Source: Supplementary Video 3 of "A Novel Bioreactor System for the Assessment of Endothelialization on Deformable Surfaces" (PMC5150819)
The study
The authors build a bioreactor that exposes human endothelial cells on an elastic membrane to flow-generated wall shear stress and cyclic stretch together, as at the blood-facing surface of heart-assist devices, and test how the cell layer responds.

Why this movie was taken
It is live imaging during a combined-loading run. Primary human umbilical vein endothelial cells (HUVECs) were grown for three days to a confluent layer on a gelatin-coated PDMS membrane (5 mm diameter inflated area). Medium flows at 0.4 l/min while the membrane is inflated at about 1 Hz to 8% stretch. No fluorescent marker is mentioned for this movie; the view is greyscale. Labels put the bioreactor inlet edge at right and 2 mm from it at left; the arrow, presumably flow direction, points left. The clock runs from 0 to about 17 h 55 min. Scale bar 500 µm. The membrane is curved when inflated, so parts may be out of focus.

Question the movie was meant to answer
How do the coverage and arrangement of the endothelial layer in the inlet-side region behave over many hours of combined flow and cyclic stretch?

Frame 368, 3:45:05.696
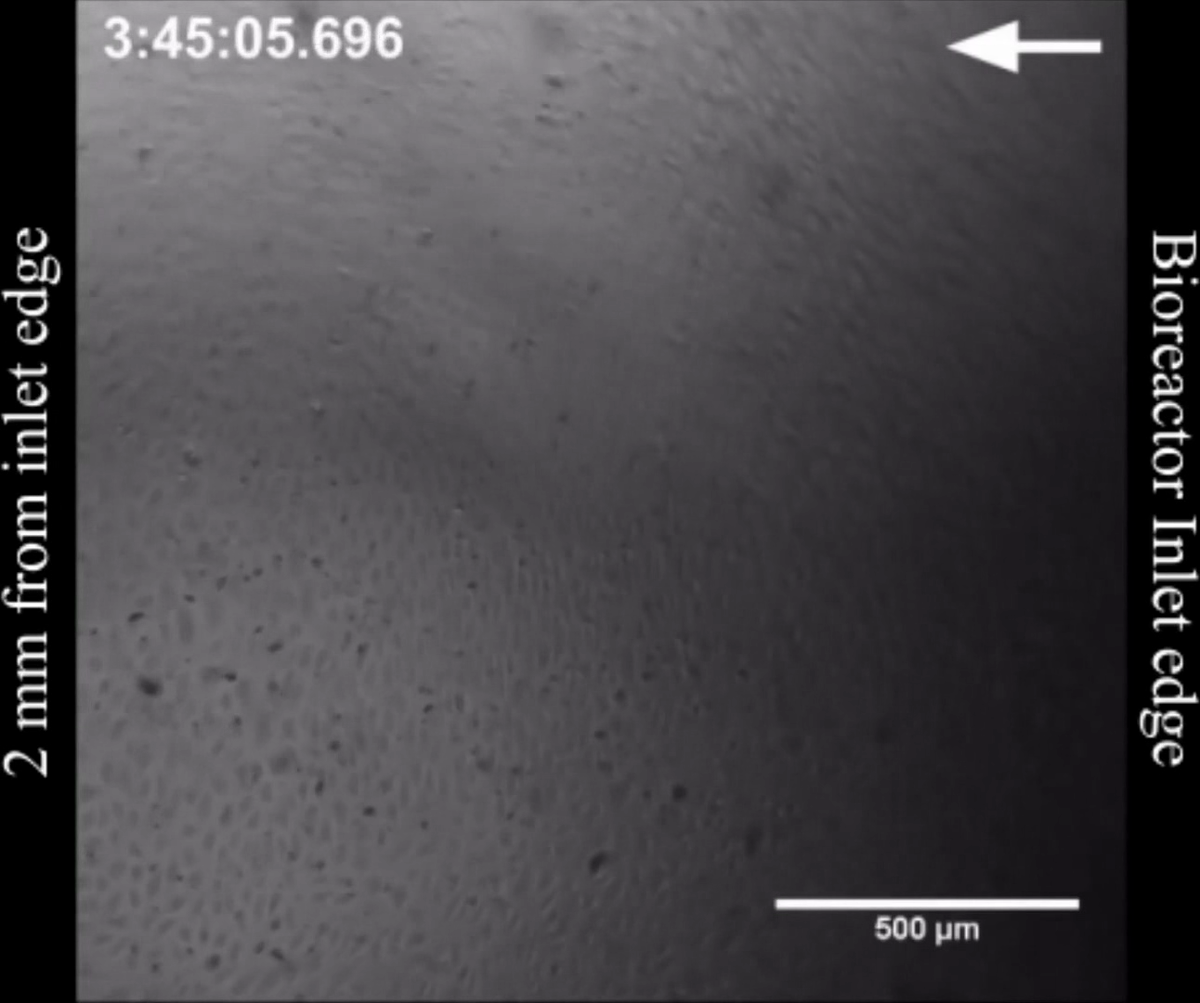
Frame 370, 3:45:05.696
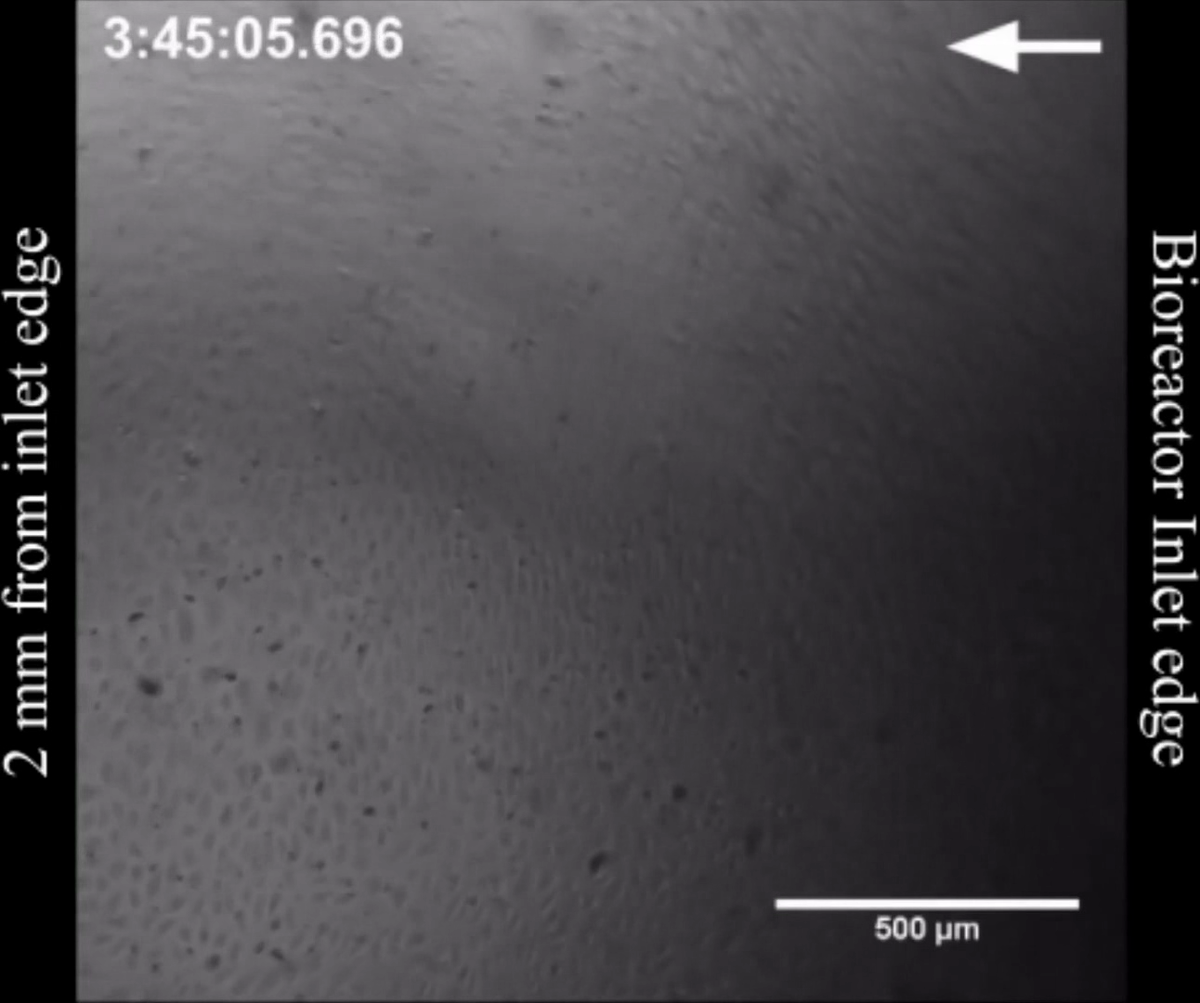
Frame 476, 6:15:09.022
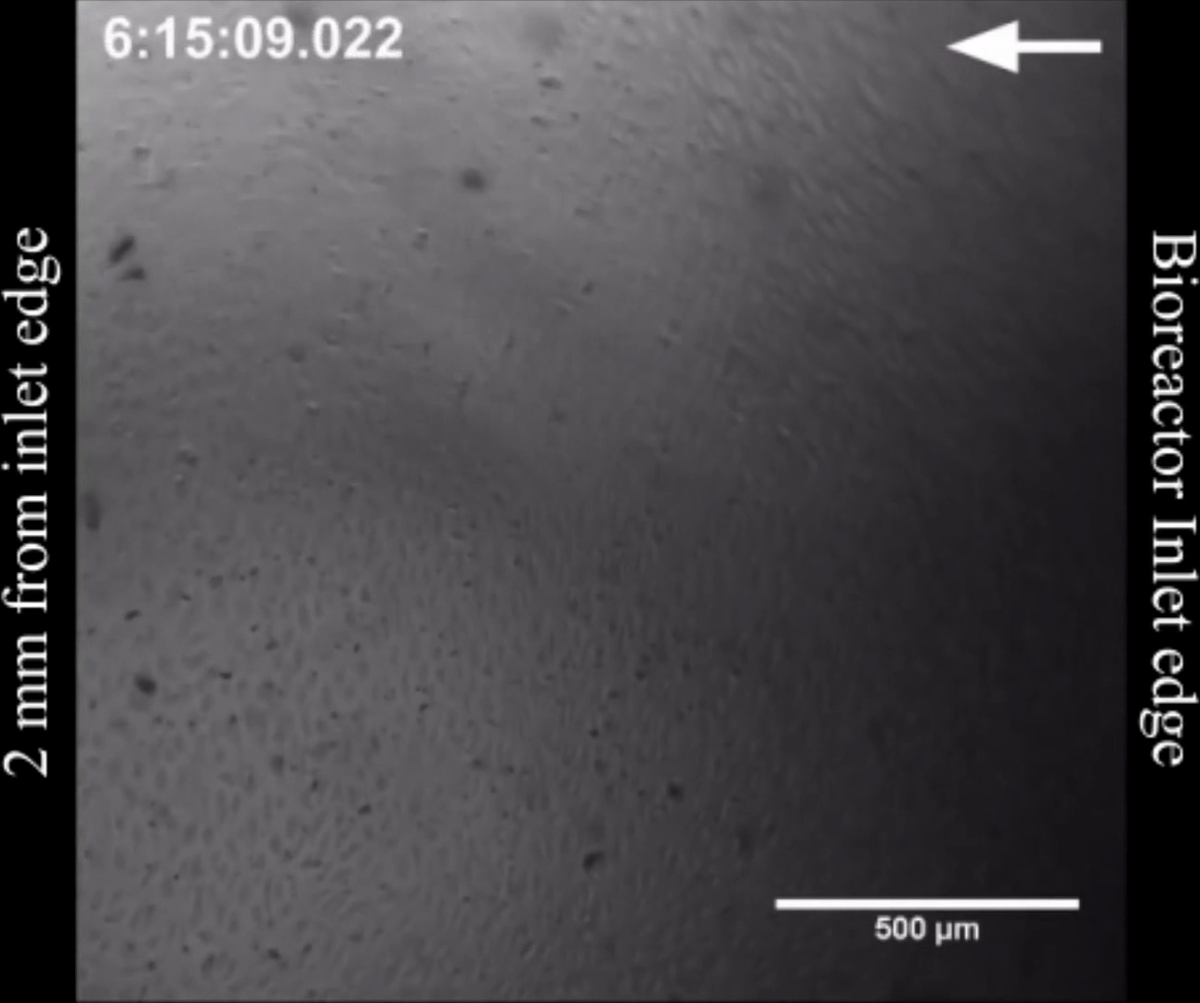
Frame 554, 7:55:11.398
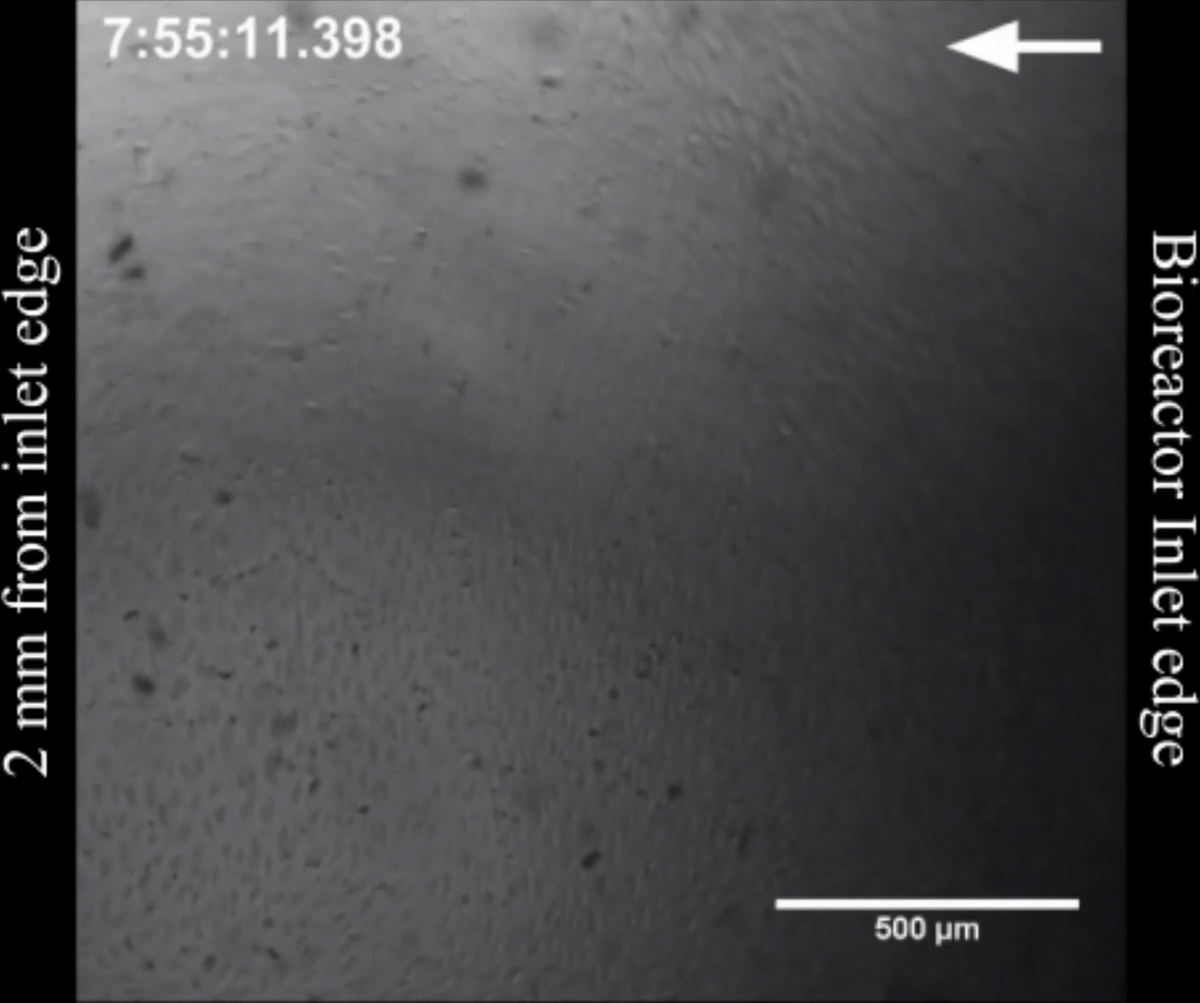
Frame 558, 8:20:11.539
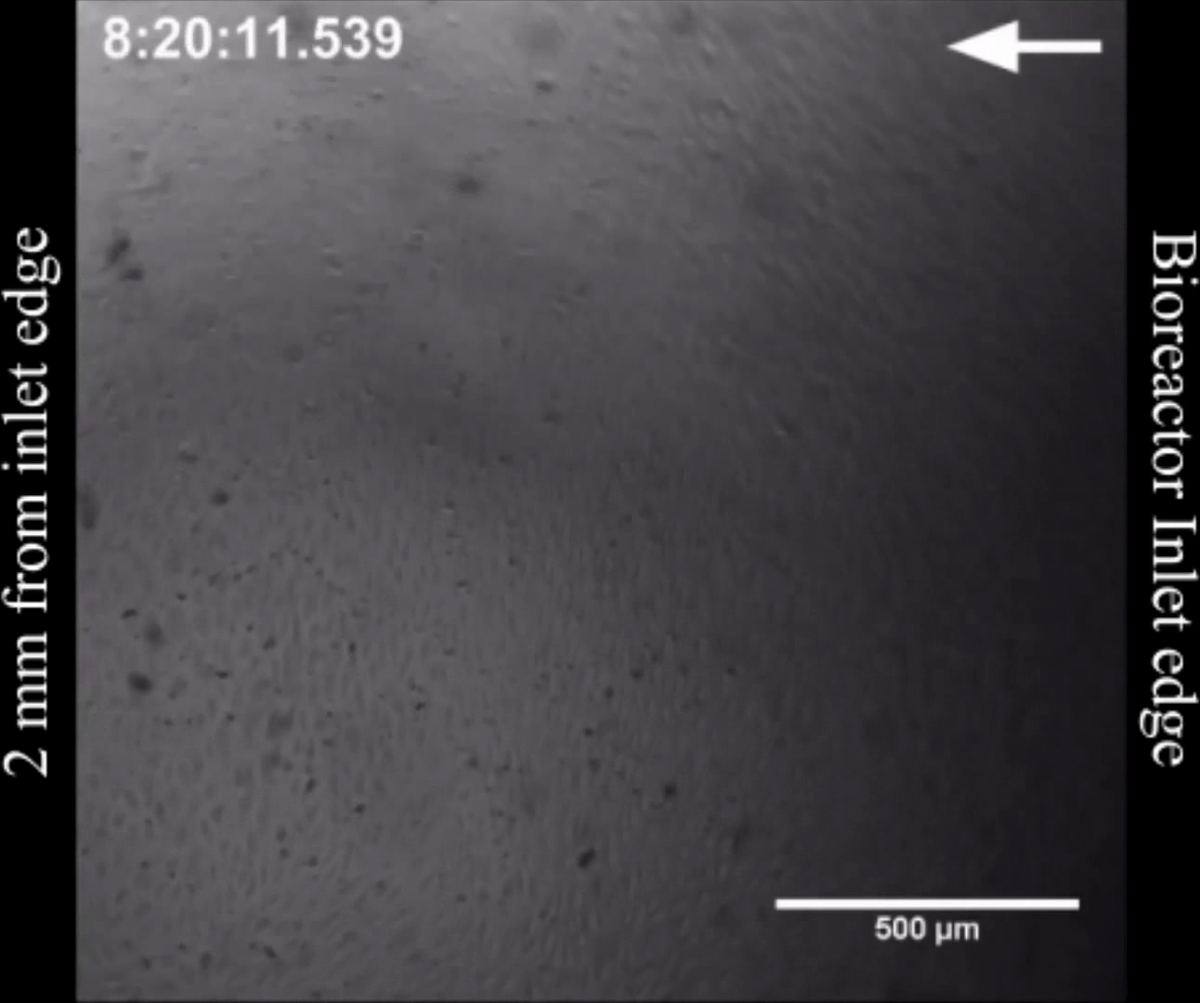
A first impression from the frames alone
The crosswise and oblique domains may be one circumferential pattern around the membrane centre. Seen: mid-layer cells stand crosswise and upper inlet-side cells slant obliquely. In several views (for example 8:20 and 14:35) some cells in the lowest part of the layer appear to slant the opposite way. Upper downstream relief at 3:45 runs near the flow axis, although shading makes it unreliable. Together these directions resemble arcs around a point in the lower downstream region or just beyond it. Landmarks also spread from about that area during stretch: they move least near the 2 mm end, and upper ones move more than lower ones. Established: a clamped inflating disc strains mainly radially near its rim and nearly equally in both directions at its centre, and cells tend to turn away from the larger strain. Inference: crosswise near the inlet may partly mean circumferential, which points toward stretch or dome-shaped flow rather than uniform shear. Two cautions apply: the upper slant existed at the start, and the 2 mm end is close to the low-anisotropy centre, where strain avoidance should be weak.

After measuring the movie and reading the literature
Crosswise cells real; ring around centre unproven
Cells near the inlet of a pulsing, flow-swept membrane lie roughly crosswise to the flow, but the movie cannot show that they form a ring around the membrane centre, because optics distort the most ring-like part, and the paper's stained images already picture broad arcs.

The tests that would decide the claim come first. A ring fit over the whole membrane, a flow-only run and a stretch-only run are not available from this movie. The test that could be run, circles about the measured stretch centre against plain crosswise, was a draw: circles lead in 3 of 5 loaded epochs and crosswise in 2, never by more than 0.04.

Cells on this membrane feel flow over a dome and cyclic stretch. The first reader saw crosswise, oblique and opposite-slanting cells and proposed one ring around the membrane centre.

The directions appear in the texture, and over the whole field a circular model fits far better than one direction. But debris, which should have no preferred direction, is stretched in 4 of 10 regions, often like the cells. These include all three upper regions and the lower middle, the two places that most suggest a ring. Debris counts there are sometimes only 2-4, so some are uncontrolled rather than refuted.

In the 6 regions where debris is round, cells are truly elongated, and all 6 lie within 22° of crosswise at 16-18 h. One, lower left, keeps a weak opposite slant. Elongation rose clearly in 2 of 6, barely changed in 3 and fell in 1, so growing order is local.

Landmark displacement places the stretch centre about 2.3 mm from the inlet, beyond the left edge as the reader guessed, but near mid-height. It drifts by up to 100 pixels between epochs, more than its confidence interval. The whole-field orientation centre is 0.8-0.95 mm away late, but that estimate uses suspect pixels.

Video 4 shows a fan in 3 of 3 inlet-band regions and none of 3 inner ones. Two of the three had similar angles at the start, and upper debris is also stretched.

The source paper already quantifies crosswise front cells and flow-parallel flanks. Its 0.4 l/min actin image shows broad arcs without relief shading; at 0.2 l/min with the same target stretch they are weak, judged by eye from one sample each. The same group later saw crosswise cells under 8 Pa flow without stretch.

Seen: roughly crosswise cells in the controlled regions. Inferred: a high-shear response bent by dome geometry. Untested: any role of stretch. What is new beyond the paper is small: a stretch centre and a time course.

Verdict: directions partly confirmed, the ring around the centre undecided, and arcs already pictured by the authors.

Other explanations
1. Strain avoidance making a ring around the membrane centre (about 25% as main cause). For: modelled radial strain reaches 0.297 near the rim with low circumferential strain there; actin arcs at 0.4 l/min; circles lead in 3 of 5 loaded epochs, by at most 0.04. Against: crosswise leads in 2 of 5; actin stays crosswise in the middle, which the paper calls equibiaxial; weak arcs at 0.2 l/min with the same target stretch. The whole-field orientation centre late is 0.8-0.95 mm from the stretch centre, but that fit includes optically suspect pixels, so this counts little; the lower-box centre is not stable either.

2. Optical arc for the ring-like appearance as a whole (about 20%). For: stretched debris in 4 of 10 regions. Against: round debris beside elongated cells in 6 of 10, and arcs in stained actin.

3. Pattern present before loading (about 5%). At clock 0 the lower-box score is 0.03 crosswise and 0.05 circular. But the upper slant was already there, and a large image jump separates 0:00 from 0:50, so the baseline is imperfect. In Video 4 part of the fan was present at the start.

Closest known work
Nearest: PMC5150819 (source, opened): same device, 0.4 l/min and 8% stretch; crosswise front cells quantified and arcs pictured. Left as new: only a measured stretch centre and an orientation time course, neither of which decides the ring question.
PMC9165505 (passages opened): same group; parallel at 1.4 Pa, perpendicular at 8 Pa, flat and without stretch.
PMC4941569 (passages opened): HUVECs perpendicular to the larger strain when strain acts alone, along flow at about 0.55 Pa combined, no alignment under equibiaxial strain.
PMC7005002 (passages opened): lymphatic cells perpendicular to flow in shear gradients; no stretch.
PMC9802216 (not opened, search listing only).
PMC7851026 (searched for orientation words, no match).

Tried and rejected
Whole-field circular fit: rejected as proof, since all three upper regions fail or lack the debris control. Free centre in the lower box: drifted from x = 29 to x = -1513, unusable. Checks gave no output and were rewritten as 13 and 25. My first draft called the lower opposite slant real; the lower-middle debris (4 objects late, aspect 1.43; 13 early, 1.71) does not support that, so it is withdrawn there. Not run: numerical ring fit of the actin image, flow-only or stretch-only comparison, Video 4 stretch centre.

